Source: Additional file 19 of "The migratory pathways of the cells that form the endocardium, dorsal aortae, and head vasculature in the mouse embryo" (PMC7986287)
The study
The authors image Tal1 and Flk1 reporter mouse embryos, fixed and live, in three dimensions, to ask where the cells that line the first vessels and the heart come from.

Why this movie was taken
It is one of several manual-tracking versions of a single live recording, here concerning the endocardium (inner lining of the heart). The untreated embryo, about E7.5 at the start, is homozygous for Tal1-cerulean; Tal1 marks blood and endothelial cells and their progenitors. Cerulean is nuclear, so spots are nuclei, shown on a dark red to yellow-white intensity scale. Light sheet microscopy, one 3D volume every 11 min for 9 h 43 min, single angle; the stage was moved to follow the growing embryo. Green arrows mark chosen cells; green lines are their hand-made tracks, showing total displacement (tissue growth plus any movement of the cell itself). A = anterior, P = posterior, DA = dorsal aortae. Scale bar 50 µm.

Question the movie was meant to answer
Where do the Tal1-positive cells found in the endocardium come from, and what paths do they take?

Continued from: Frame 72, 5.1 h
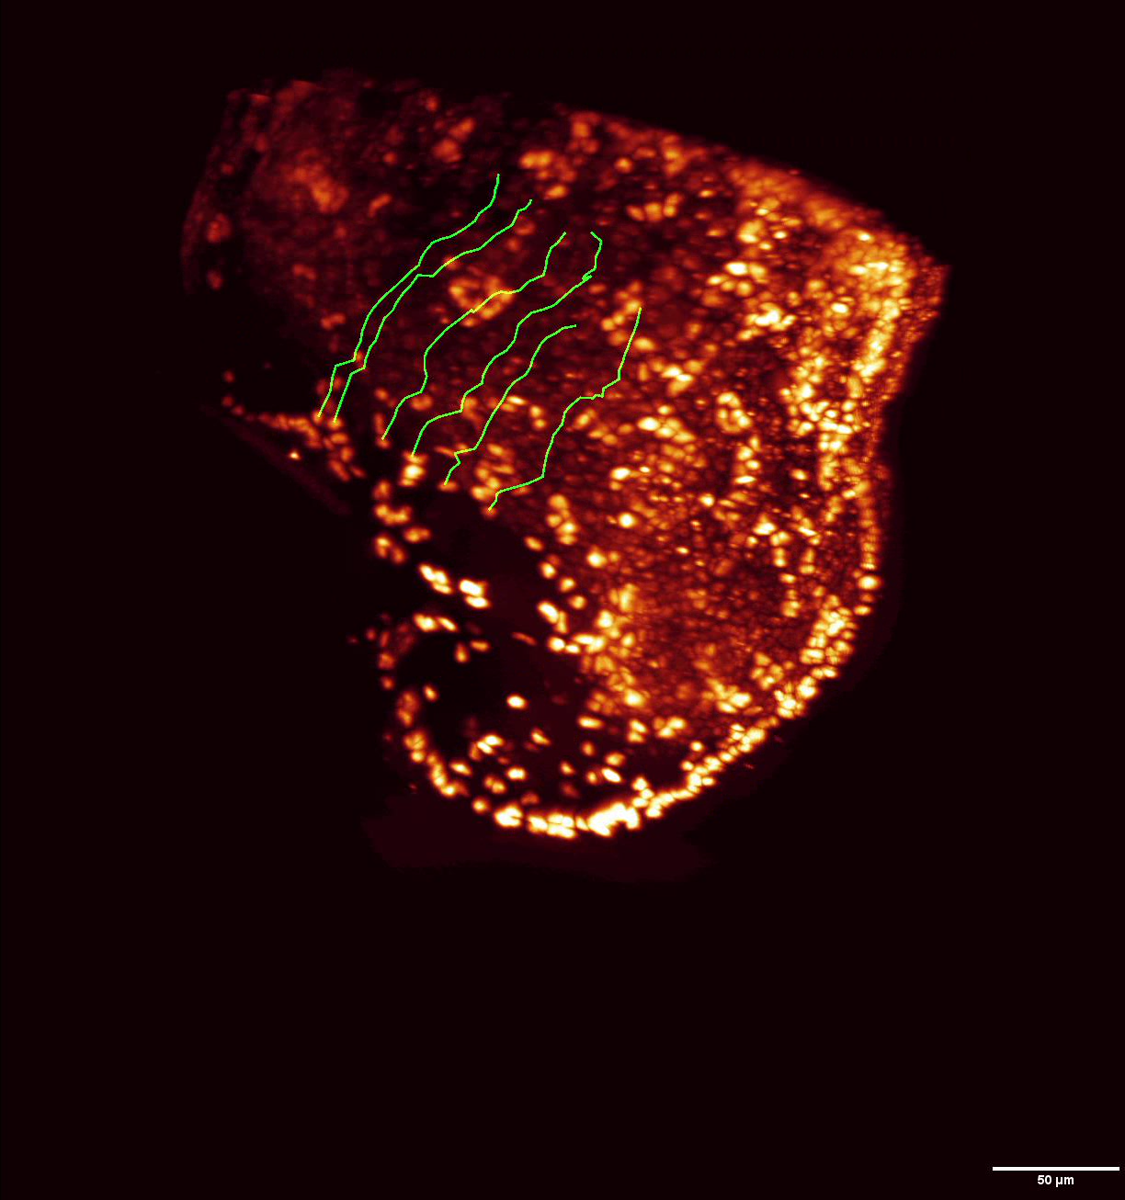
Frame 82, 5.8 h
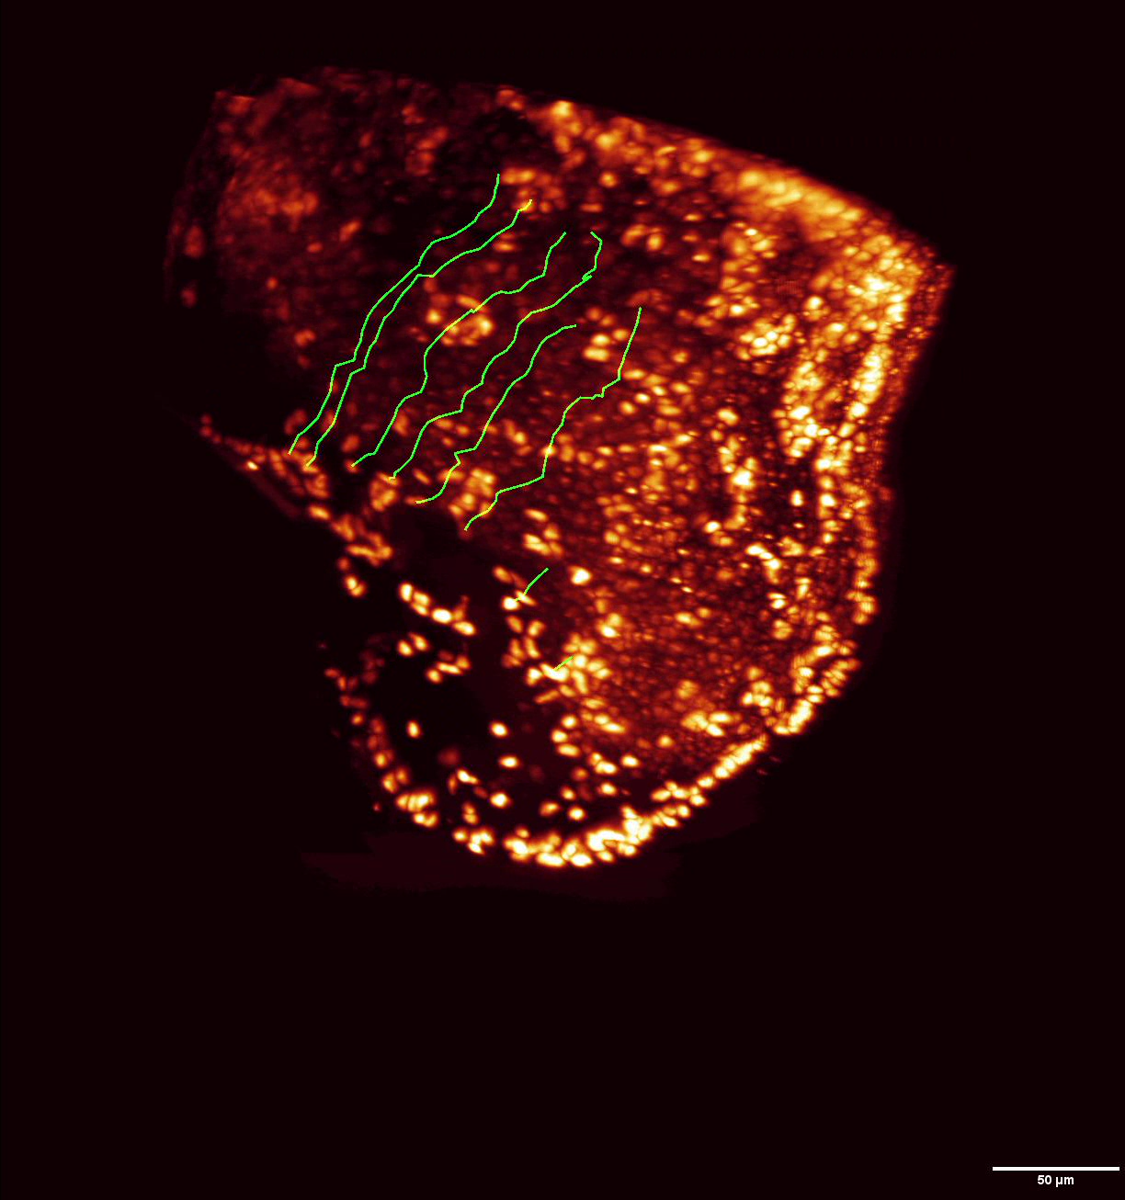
The heart-side Tal1-positive cells keep flowing anteriorly and distally, but the front of the stream now outpaces its rear. The leading pair covers about 19–21 µm in 0.7 h and the four cells behind about 12–16 µm, advancing fairly steadily without another large step like the one before. The cells keep their order. The leaders now touch the endocardial row in projection, but its nuclei move about 18 µm, almost as far, so the leaders are carried with the row rather than clearly gaining on it. The front-to-rear gradient is thus shared by tracked and untracked cells, which fits regional stretching or slight rotation better than individual migration.

Tracking now also includes two more distal cells, bordering the dense flank mesoderm. Both head anteriorly and distally, one covering about 14–18 µm, the other followed only at the end. This widens the candidate source along the flank, but neither has reached the labelled endocardium. Nuclei along the posterior wall slide about 8 µm distally with almost no anterior movement, so the heart side adds an anterior swing to a distal shift that the whole embryonic region shares.

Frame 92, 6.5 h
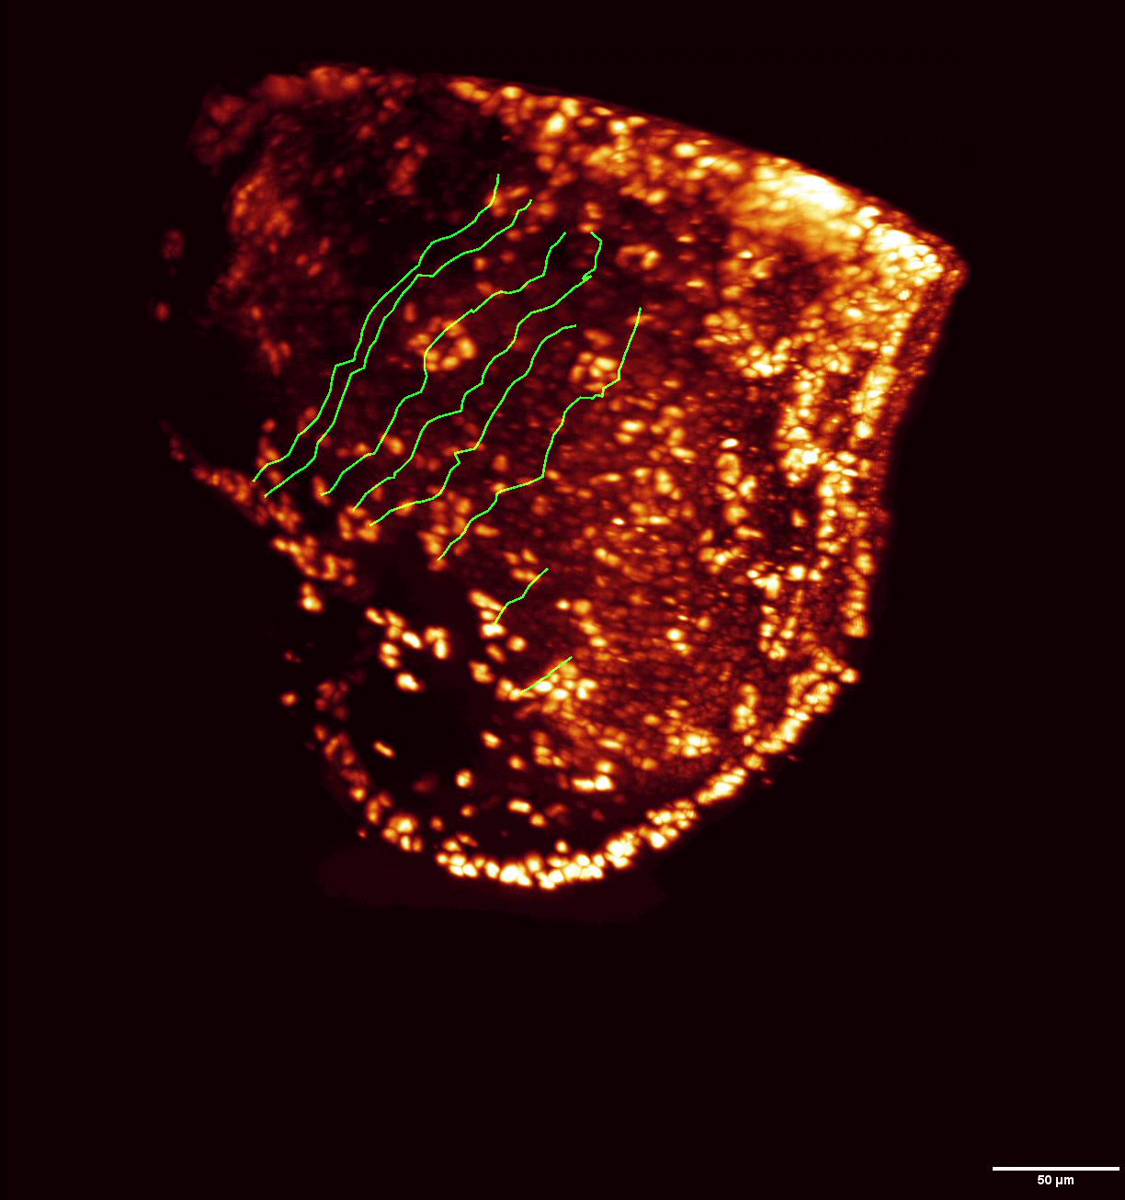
The Tal1-positive stream keeps flowing anteriorly and distally, but the front-to-rear speed gradient of the last interval does not persist. The leading pair covers about 18–21 µm, and the fourth and fifth cells match them at about 20 µm; the others move about 13–17 µm, all fairly steadily. The fifth cell closes on the fourth and leaves the sixth behind, widening that gap from about 22 to 30 µm. Such uneven spacing within a shared flow hints at local rearrangement, possibly active motility, though depth changes could contribute.

Endocardial nuclei ahead move by a similar 18 µm, so the leaders gain little. They lie against the flank-facing side of the row, whose nuclei continue both anterior and distal to them, so they border the endocardium without having clearly entered it. A short chain of untracked nuclei distal to the row bends into a more compact arc, perhaps early vessel assembly. The two more distal tracked cells keep the same heading, so the flank remains a plausible source. Posterior-wall nuclei slide about 9 µm distally but not anteriorly, so regional deformation of the heart side, added to a general distal shift, remains the likeliest main carrier.

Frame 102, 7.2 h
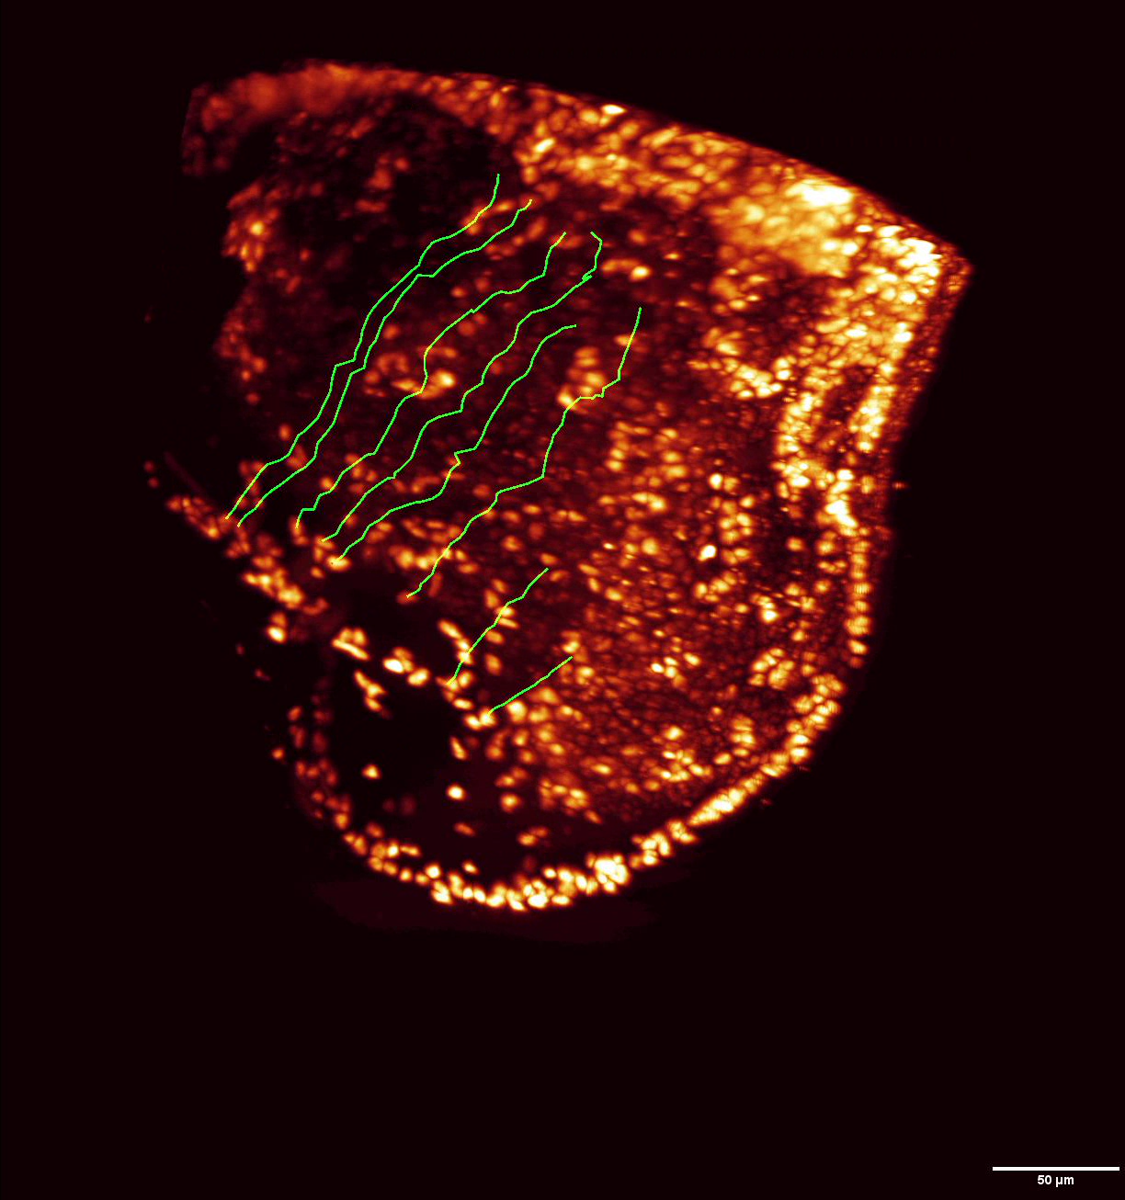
The Tal1-positive cells beside the heart keep streaming anteriorly and distally, while the nuclei distal to the endocardial row become more cord-like. The six older tracked cells cover about 16–20 µm in order, and nearby row nuclei move by a similar amount, so shared tissue movement still explains most of the flow. The distal tip shifts about 10–12 µm, and posterior-wall nuclei slide about 8 µm, distally only.

The loose arc of untracked nuclei noted before straightens and nears the flank nuclei, and together they form an almost continuous chain from the row to the two distal tracked cells. This probably reflects angioblasts lining up into a vessel cord, and it strengthens the case for a distal flank contribution, though contact cannot be confirmed.

The seventh cell travels about 28 µm and closes on the eighth (about 18 µm). But roughly half comes in one early step that its neighbours do not share, so reassignment to an adjacent nucleus is as plausible as rapid migration.

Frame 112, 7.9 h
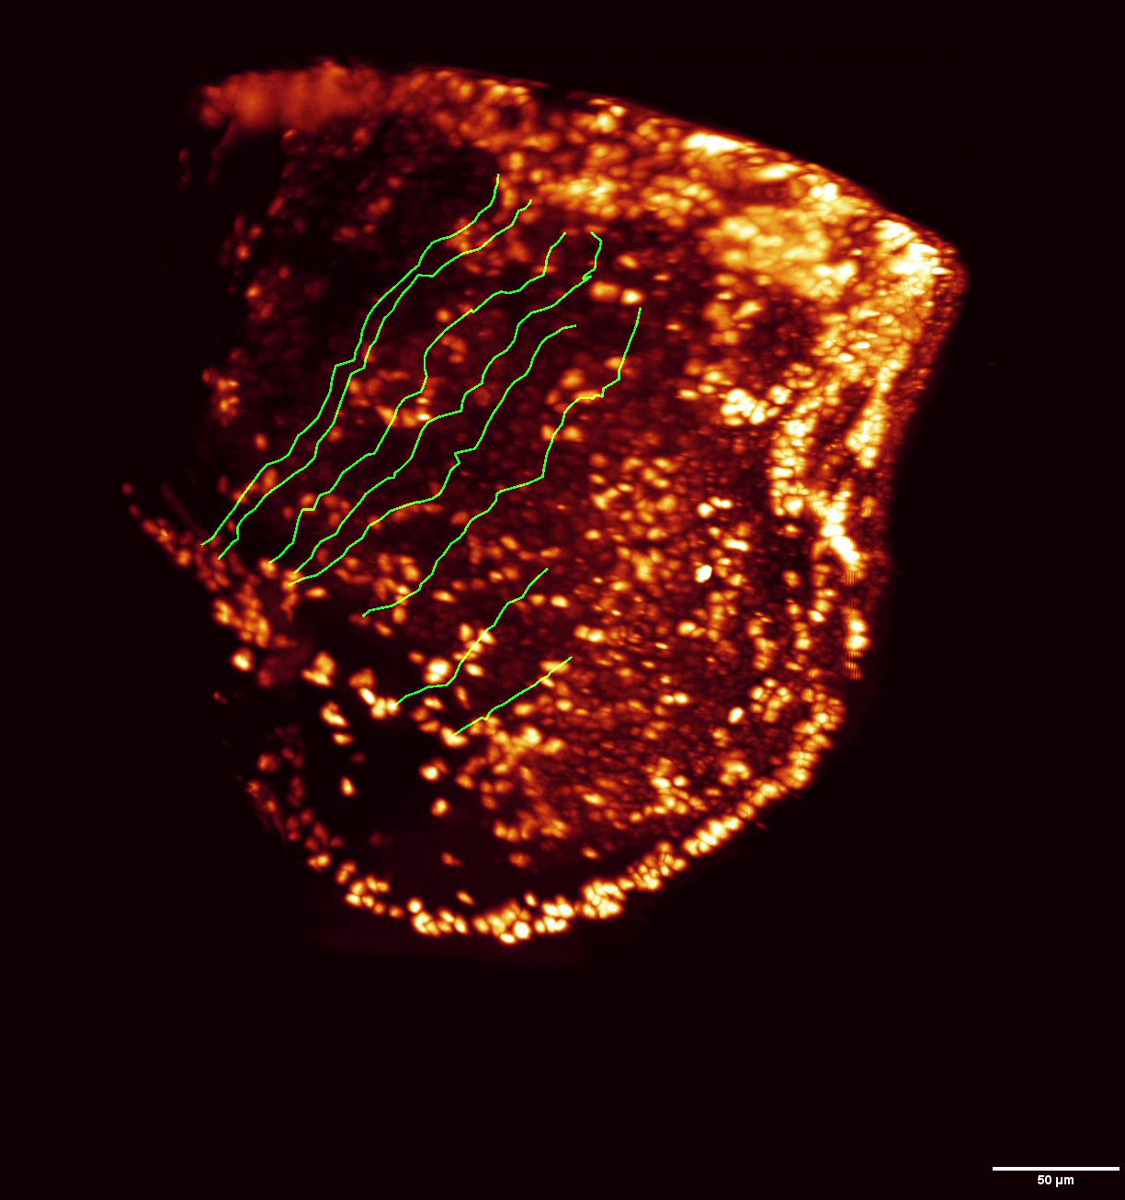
The Tal1-positive stream is converging on the heart region: the cells toward its rear now head more anteriorly, while the front four keep a stronger distal component. The leading pair covers about 15 µm. Nuclei in the endocardial row move a similar 16 µm, so the pair stays against the row's flank-facing side without pushing in. The fifth cell turns anteriorly, covers about 20 µm and closes its roughly 10 µm gap to the fourth until they overlap in projection. This supports local rearrangement, although they could lie at different depths.

The seventh cell travels about 24 µm, ahead of the eighth (about 14 µm) and of the chain nuclei in front, and ends close behind them. With progress spread over the interval, this fits an angioblast joining a forming cord, perhaps by migrating along it, better than the last jump did. It is the clearest sign so far of a distal flank contribution. Still, the distal tip also shifts by roughly 13 µm and posterior-wall nuclei by about 9 µm, distally, so tissue movement probably carries much of the flow.

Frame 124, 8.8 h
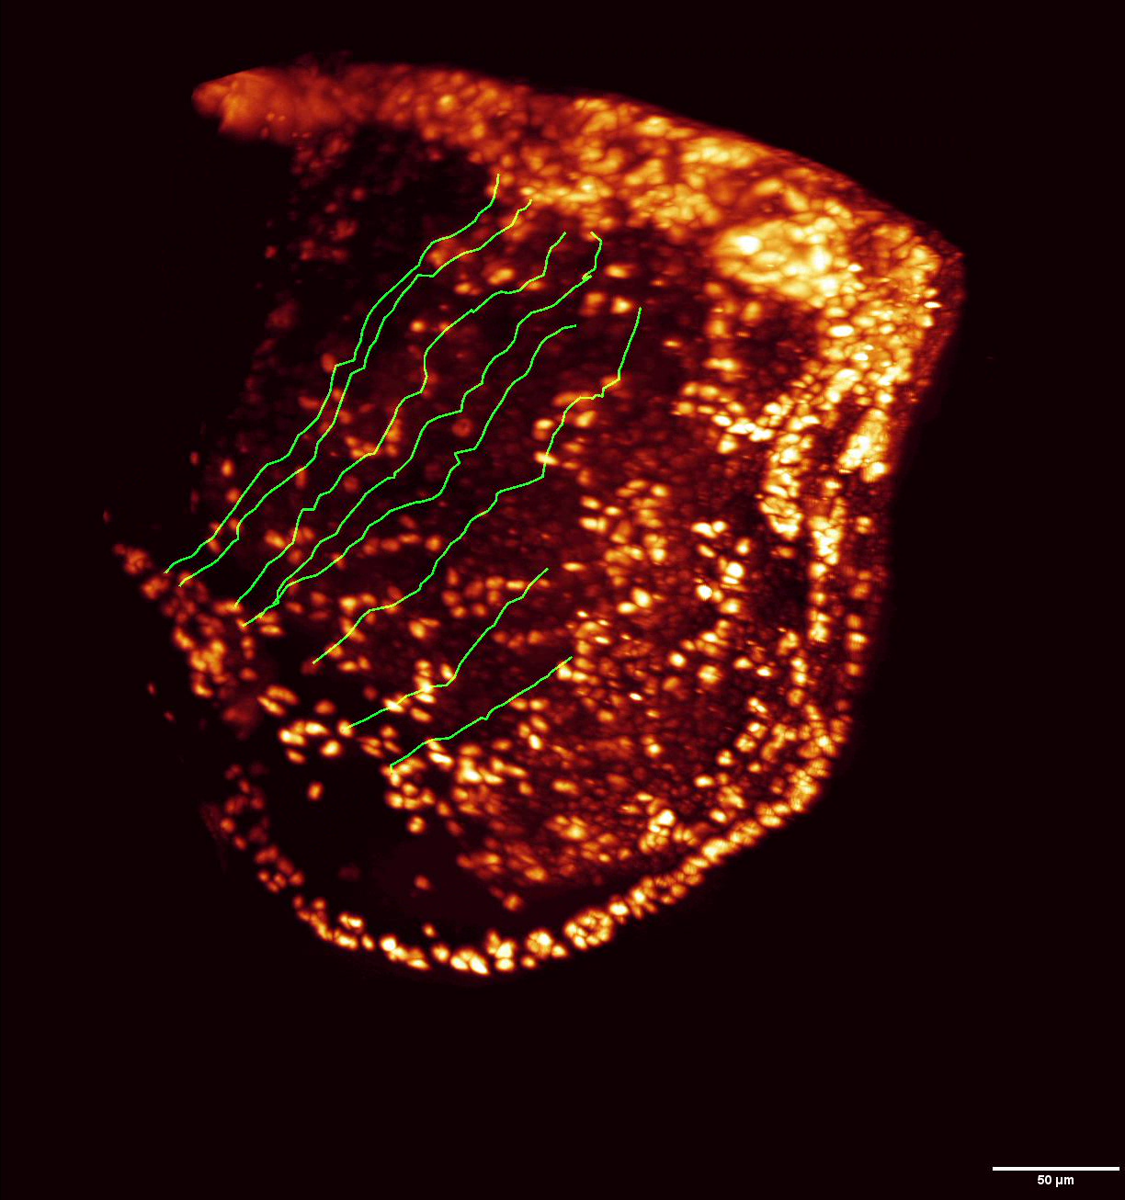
The Tal1-positive cord distal to the endocardial row is compacting as flank cells keep feeding toward it. Scattered nuclei between row and flank draw into a short band about two nuclei thick, and a tight cluster forms at the eighth cell, narrowing the nucleus-poor gap between them. This fits angioblasts packing into a vessel cord, though a lumen cannot be judged from nuclei alone.

The seventh cell covers about 20 µm, no faster than the chain nuclei ahead (roughly 21 µm), so it now behaves like a member of the cord. The eighth, at about 28 µm, moves fastest, steadily, with flank neighbours that seem to advance with it.

The leading pair covers about 18–19 µm, the same as nearby row nuclei, so it still does not push in. The fourth and fifth cells no longer overlap: they run along one path, roughly one nucleus length (about 9 µm) apart. The distal tip advances about 14 µm. Posterior-wall nuclei slide only about 6 µm, distally, so regional deformation or slight rotation of the heart side still dominates.

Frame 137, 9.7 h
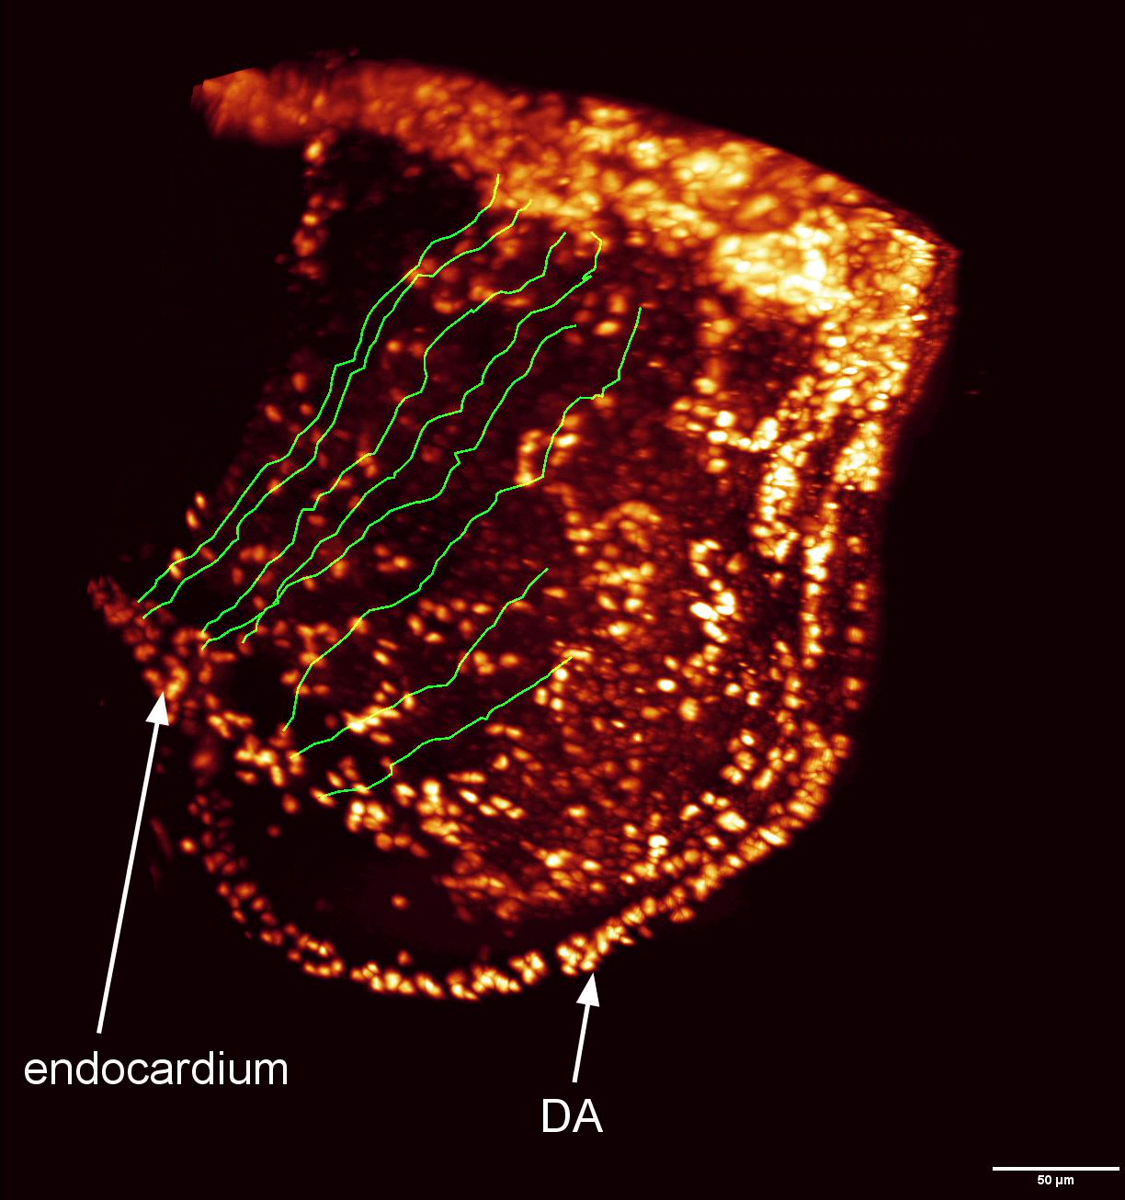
The Tal1-positive flank cells now border the endocardial population, supporting a lateral contribution, although none is clearly incorporated. The leaders (16–19 µm) still match the row (about 18 µm) and, with the third and fourth cells, lie about one nucleus from its flank-facing side. The sixth cell turns sharply distally, covers about 30 µm and reaches the nuclei beside the distal cord, skirting a nucleus-poor patch that has separated the flank cells from the cord since about 5 h. The row, the cord and the fourth to sixth cells now outline this patch. Because it persists rather than opening here, it may be Tal1-negative heart mesoderm or a body-cavity space as readily as a vessel lumen.

The seventh cell advances about 23 µm. The eighth covers about 29 µm and moves ahead of its cluster, but roughly half comes in one step around 9.4 h that its neighbours do not share, so reassignment is possible. The fourth and fifth cells now sit about 16 µm apart, so their earlier overlap probably reflected shared paths rather than lasting contact.

Behind the stream, separate flank nuclei draw into loops over several successive intervals, probably angioblasts assembling a first capillary network. Overall, flank cells approach the heart mostly with deforming tissue plus some local rearrangement; migration remains unproven.

